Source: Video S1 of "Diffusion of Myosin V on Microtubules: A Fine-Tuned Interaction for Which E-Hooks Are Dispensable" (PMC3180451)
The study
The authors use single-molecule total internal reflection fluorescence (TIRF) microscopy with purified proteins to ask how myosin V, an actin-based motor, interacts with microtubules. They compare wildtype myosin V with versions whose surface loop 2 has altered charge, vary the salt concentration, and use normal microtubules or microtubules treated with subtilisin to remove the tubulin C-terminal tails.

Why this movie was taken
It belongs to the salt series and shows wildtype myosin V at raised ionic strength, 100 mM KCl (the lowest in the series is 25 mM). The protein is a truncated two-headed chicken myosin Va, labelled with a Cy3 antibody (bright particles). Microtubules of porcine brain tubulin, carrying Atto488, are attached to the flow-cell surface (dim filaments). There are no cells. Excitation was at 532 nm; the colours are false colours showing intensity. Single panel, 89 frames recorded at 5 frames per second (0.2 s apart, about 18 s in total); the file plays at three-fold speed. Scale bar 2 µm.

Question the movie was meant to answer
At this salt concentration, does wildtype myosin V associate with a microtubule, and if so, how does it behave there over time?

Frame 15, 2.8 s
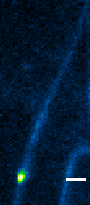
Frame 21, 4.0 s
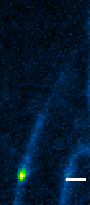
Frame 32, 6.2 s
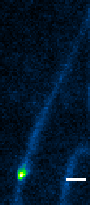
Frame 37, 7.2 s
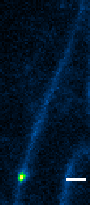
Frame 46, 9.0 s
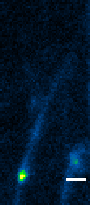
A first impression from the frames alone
The motor stays in one short stretch for about 7 s, too confined for one free diffusion coefficient. Seen: from 2.8 to 9.8 s the motor reverses many times but covers only about 0.5-0.6 µm of lattice. After 10 s it covers about 1.5 µm in a similar time. Inference: with the notes' 0.06-0.1 µm²/s, a free one-dimensional walk over 7 s should cover roughly 1.5-2 µm, so staying within 0.6 µm should be rare. Brief holds may be chance, as the notes say, but this long stretch of moves that keep cancelling is harder to dismiss. The motor may be caged by a sticky patch, an obstacle on each side (surface anchor, lattice defect, end of a second filament) or a slower binding mode, and then escape near 10 s. Localisation noise or blur could also inflate the step-based coefficient.

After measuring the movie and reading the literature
Motor lingers in one stretch of microtubule
At 100 mM salt one myosin V motor jiggled for about 7 s within roughly half a micrometre of microtubule before wandering off, which is only borderline unusual for one random walk, whereas the one tracked motor in each of the paper's other three movies does switch between true stops and diffusion.

The motor in Video S1 does linger: 1 episode, 1 motor, 1 movie. From 2.8 to 9.8 s it moves back and forth over only 0.53-0.65 µm of microtubule, and afterwards covers 1.2-1.4 µm in a similar time. The mean squared displacement flattens at about 0.03-0.04 µm² within a second. Neither drift (at most 0.15 px) nor localisation error (about 0.01 µm on a static spot in S4) makes this. The observation is confirmed.

The inference, that one free diffusion coefficient cannot do this, is only partly supported. What counts against it: scans that allow any window length give P of about 0.2-0.34, a change-of-mobility scan gives 0.04-0.33, steps are near Gaussian, and their negative correlation is not significant. What counts for it: with the track's own D (0.07-0.09 µm²/s) and full 200 ms blur, so small a range occurs in about 1% or fewer of walks for that fixed window, in 2-5% for any such window, and a second scan gives 0.026. Inside the window D is 0.024-0.036, and at D = 0.035 the range is ordinary. If mobility did change, a cage fits better than slow free diffusion, but that window was picked after seeing the track. When the motor returns to the stretch after 11 s it is not clearly held. I put a real slow or confined episode at about even odds; its cause is untested.

The comparison movies show something different. Three of three, one main track each, contain arrests. In S3 (Minus13) the motor stands still for about 19 s (frames 78-174, s.d. 0.019 µm) and then moves again. In S4 (wildtype, no E-hooks) it is held at nearly the same position twice, frames 18-26 and about 52-81 (9.24 and 9.28 µm along the track). S2 (wildtype) has holds of 1.6-2.2 s. Matched single-D walks give such stillness with P below 0.01. Whether filament crossings in S2 or the microtubule end in S3 contribute is untested. S1 has no arrest. Salt, construct and microtubule differ among these movies, so no salt effect follows.

The paper cites Video S1 only as proof of diffusion at 100 mM, from a single event (Fig 2A). Its diffusion numbers are from 25 mM, as one Gaussian D and a pooled linear MSD. It separates stationary from diffusing particles and proposes trapped and diffusive states across constructs; the text read does not discuss switching within a track, although a flat stretch shows in Fig 5B. Spastin's local D also scatters without saltation. Many 100 mM tracks would be the test.

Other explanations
1. Chance in a single-D walk (about 50%). For: omnibus scans not significant. Against: window-specific tests at P 0.005-0.05.
2. Temporary slower free diffusion, D about 0.02-0.035 (about 20%). For: noise-corrected window D; at D = 0.035 the any-window P is 0.30, so the range is ordinary. Against: MSD flattens from about lag 4.
3. Cage or sticky patch of about 0.5 µm (about 25%). For: flat MSD and ABC preference. Against: after 10 s the motor returns to the same stretch without being clearly held; 0.1 µm occupancy P = 0.08 and 0.4 µm occupancy P = 0.13. No obstacle is visible.
4. Artefact (about 5%). Drift at most 0.15 px; localisation noise well below step size; blur included in the simulations (200 ms integration); pixel duplication alters numbers, not the pattern. Filament wobble was not separately excluded.
5. True arrest: not seen in S1. Minimum 8-frame s.d. is 0.050-0.057 µm, as expected for free diffusion (P 0.30-0.45).

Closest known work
PMC3180451 (source, opened): nearest paper, same molecule and assay; one D, linear pooled MSD, stationary versus diffusing particles. Left as new: possible change of mobility within a single track.
PMC3521757 (spastin, opened in passages): single-molecule diffusion on microtubules with local D from sliding windows, exponentially distributed and read as random, 'excluding saltatory events'. Same: short windows give scattered local D, which supports the chance reading. Differs: protein and smaller D (0.0126 µm²/s).
PMC10863257 (tau confinement in live cells) and PMC9997658 (ExTrack, immobile/diffusive switching): abstracts only, not opened; leads that confinement and state switching are a familiar kind of result.
The Ali et al. myosin V studies cited by the source were searched for and not found in the open set, so whether they show pauses is untested.

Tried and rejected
Stage drift: filaments stable to 0.15 px. True arrest in S1: none; the same detector finds long arrests in S3 and S4, so it works. Pixel duplication: found and corrected; row ratio 1.81 versus column 1.64 in S1 leaves a 10-15% scale uncertainty, and S2's ratios also disagree (1.81, 2.0). Sticky site revisited in S1: not significant, occupancy P 0.08-0.13. Permanent immobile dye as cause of the S3 and S4 arrests: no clear peak at the arrest position when the motor is elsewhere. Whole-track confinement in S2: minimum 36-frame range is ordinary (P 0.66). First drift code failed on a library argument and was rerun.

